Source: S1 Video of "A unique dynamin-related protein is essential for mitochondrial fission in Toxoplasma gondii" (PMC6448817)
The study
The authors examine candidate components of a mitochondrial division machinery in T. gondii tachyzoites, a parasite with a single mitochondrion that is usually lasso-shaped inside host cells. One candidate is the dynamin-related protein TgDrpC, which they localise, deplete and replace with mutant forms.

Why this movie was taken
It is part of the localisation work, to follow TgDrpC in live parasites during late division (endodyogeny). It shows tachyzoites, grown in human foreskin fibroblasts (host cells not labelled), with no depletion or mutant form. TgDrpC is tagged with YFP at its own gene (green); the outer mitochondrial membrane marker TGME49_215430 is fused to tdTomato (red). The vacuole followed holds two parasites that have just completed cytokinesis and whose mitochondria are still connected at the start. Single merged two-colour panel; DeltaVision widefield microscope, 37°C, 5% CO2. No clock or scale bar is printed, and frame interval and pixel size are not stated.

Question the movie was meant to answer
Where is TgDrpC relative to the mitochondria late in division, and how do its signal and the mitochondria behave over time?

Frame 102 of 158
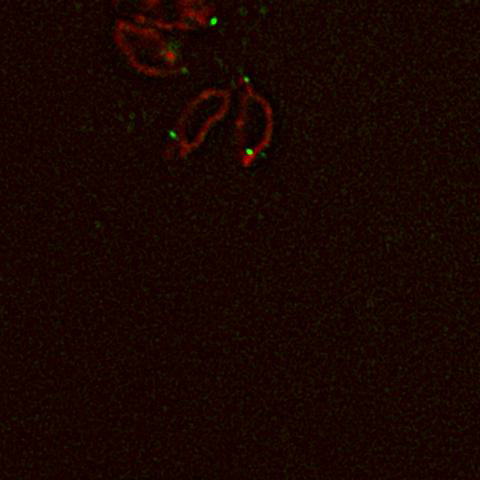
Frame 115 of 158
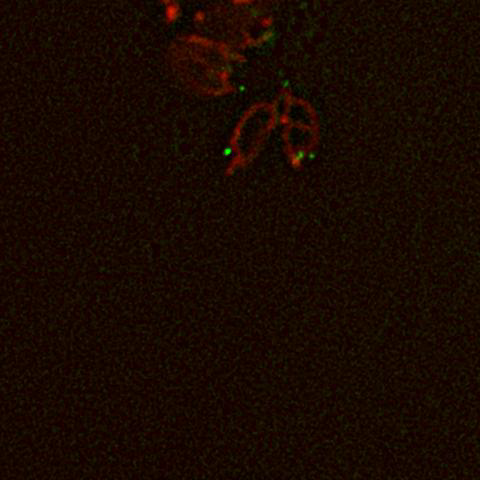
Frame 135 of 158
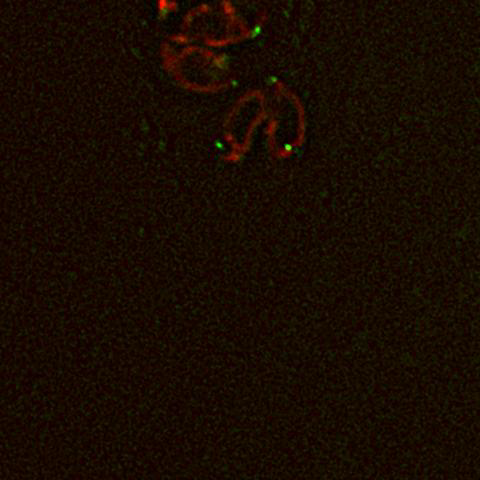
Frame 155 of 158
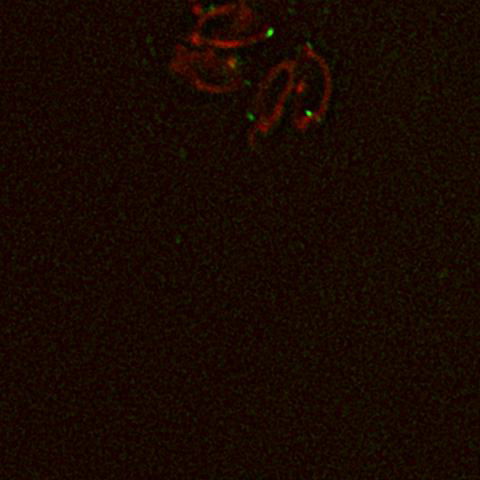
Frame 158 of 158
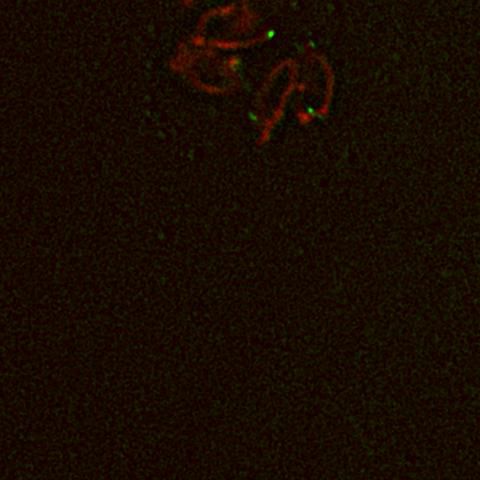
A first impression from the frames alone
TgDrpC and the remnant of the bridge stay with one sister only. Seen: after the last faint arch, the second mitochondrion keeps a short outer-membrane stalk with a TgDrpC punctum at or just beyond its tip (131, 140, 144), while the first loop ends rounded with no punctum. Expected from dynamin work: an assembly may disperse, or be divided between the two ends, after a cut. Inference: the cut, if it happened, fell to one side of TgDrpC. The stalk does not visibly withdraw, which suggests that it is anchored. Unequal inheritance of a division assembly would be worth knowing.

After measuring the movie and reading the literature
Division protein spot stays on one sister's tip
In one filmed pair of sister Toxoplasma mitochondria, a bright spot of the protein TgDrpC stays on the stalk of one sister after they stop looking connected, but it was already nearer that sister before separation, fainter green spots lie around it, and the paper already reports that one spot persists.

This is one sister pair in one movie, and the tests that would establish unequal inheritance (many pairs, z-stacks of the tip, basal-complex and K13 markers, photobleaching) cannot be run on it.

When a Toxoplasma tachyzoite divides, the daughters' mitochondria stay joined for a while at their bases. The first reader saw the green TgDrpC spot end on only one sister and proposed that a cut fell to one side of it.

The visible half holds. From frame 117 the right mitochondrion keeps a short stalk with a TgDrpC spot at its tip, while the left loop is rounded. The spot is detected, and nearer the right sister, in 43 of 43 frames of 116-158.

The cut does not create the sidedness. The spot is already nearer the right sister in 23 of 33 scorable frames of 1-35, and in 74 of 77 of 36-112. During frames 36-80 two spots are resolved in 18 of 45 frames, one dim on the arch and one straying off the membrane. Nor is the moment of separation fixed: arches reappear at 115-116 and possibly 126, and the gap is not fully dark late on.

'No punctum on the other side' is also too strong. A faint compact spot sits on the left sister's side at 13-15 counts, against 67-100 for the tip. It is above background in 41 of 43 frames, is not bleed-through, and is not a deconvolution side-lobe, since the brighter lateral spot shows none. But it touches no visible membrane, and a similar spot lies above the tip, so it need not be a partner focus. The tip spot loses about 62% of its signal, partly perhaps by bleaching.

The source already reports the core: one TgDrpC focus persists at the basal end twenty minutes after cleavage, and Fig 4A shows it on the right stalk. The passages read do not discuss which sister keeps it. S3E, a different line, is too small to score.

Best reading, about 50%: an off-centre basal focus stays where it already was. The main rival is another TgDrpC pool: later work places TgDrpC at stable endocytic micropores, with old micropore components gathering at the residual body. Tag-induced persistence is possible. One-sided retention of division-site machinery has a parallel in yeast, where ERMES holds one daughter mitochondrion to the ER. Cause, anchoring and inheritance remain untested.

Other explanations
1. Micropore or residual-body pool (about 25%): TgDrpC on an endocytic structure or at the parasite base, near which the mitochondrion ends. For: TgDrpC sits at K13 micropores stable for at least 48 min, and old micropore components accumulate at the residual body (PMC10105704); the spot strays off the mitochondrion in frames 58-80; several faint green spots surround the pole. Against: the tip spot follows the stalk for 43 of 43 frames; the source finds basal foci consistently co-localised with the mitochondrion. 
2. Unequal split with a weak matching focus on the other sister (about 10%): the left spot is real and fixed, but off membrane and not unique around the tip. 
3. All-or-none retention on one sister as the first reader proposed, produced by the cut (about 5%): the sidedness is already present before separation. 
4. No completed cut, thin bridge or projection (about 10%): arches at 115-116 and possibly 126, gap red 6-11 at 145-158. 
Modifier: YFP tag slowing disassembly. GFP-Drp1 forms disassembly-refractory puncta (PMC7479153); would explain persistence, not sidedness; untested. 
'The stalk is anchored' is inference only; a mitochondrion-pellicle tether (LMF1/IMC10) is known from an abstract.

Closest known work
Nearest: PMC6448817 (source, opened): same vacuole, one focus persists at the basal end after separation. Left over: only that it is nearer one sister before and after, in 1 pair. 
PMC10105704 (passages opened): TgDrpC at stable micropores and in daughter IMC cups, old micropore components gather at the residual body; no mitochondrial scission. 
PMC9947163 (passages opened): DrpC co-localises with micropore protein EPS15; no sister-tip scoring. 
PMC12503318 (passages opened): DrpC as micropore marker in live imaging; no mitochondrial result. 
PMC3654434 (opened): in yeast one daughter mitochondrion stays attached to ER through ERMES after division; same idea of one-sided retention of division-site machinery, different protein and organism. 
PMC7479153 (passages opened): GFP-Drp1 puncta resist disassembly; persistence, not sidedness. 
PMC11708027 (passages opened): PfDyn2 divides mitochondrion and apicoplast in Plasmodium; no sidedness after fission in the passages read. 
PMC6351216 (TgDrpC and vesicle transport): tried, not available. 
PMC11486366 (abstract only): LMF1/IMC10 tethering.

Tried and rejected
Tracking from frame 1 only: failed at the 35/36 field jump, redone with a second anchor. Red bleed-through as the source of the faint left spot: rejected, red about zero. Random noise: rejected. Deconvolution side-lobe: rejected by the brighter lateral punctum as control. The left spot as a unique partner focus: not supported, a similar spot lies above the tip. Repeated frames: none found; field jumps at 35/36 and about 113. Exact time base from Fig 4A panels: by-eye matching gave no constant interval, dropped. First run of the null test returned nothing, rerun.

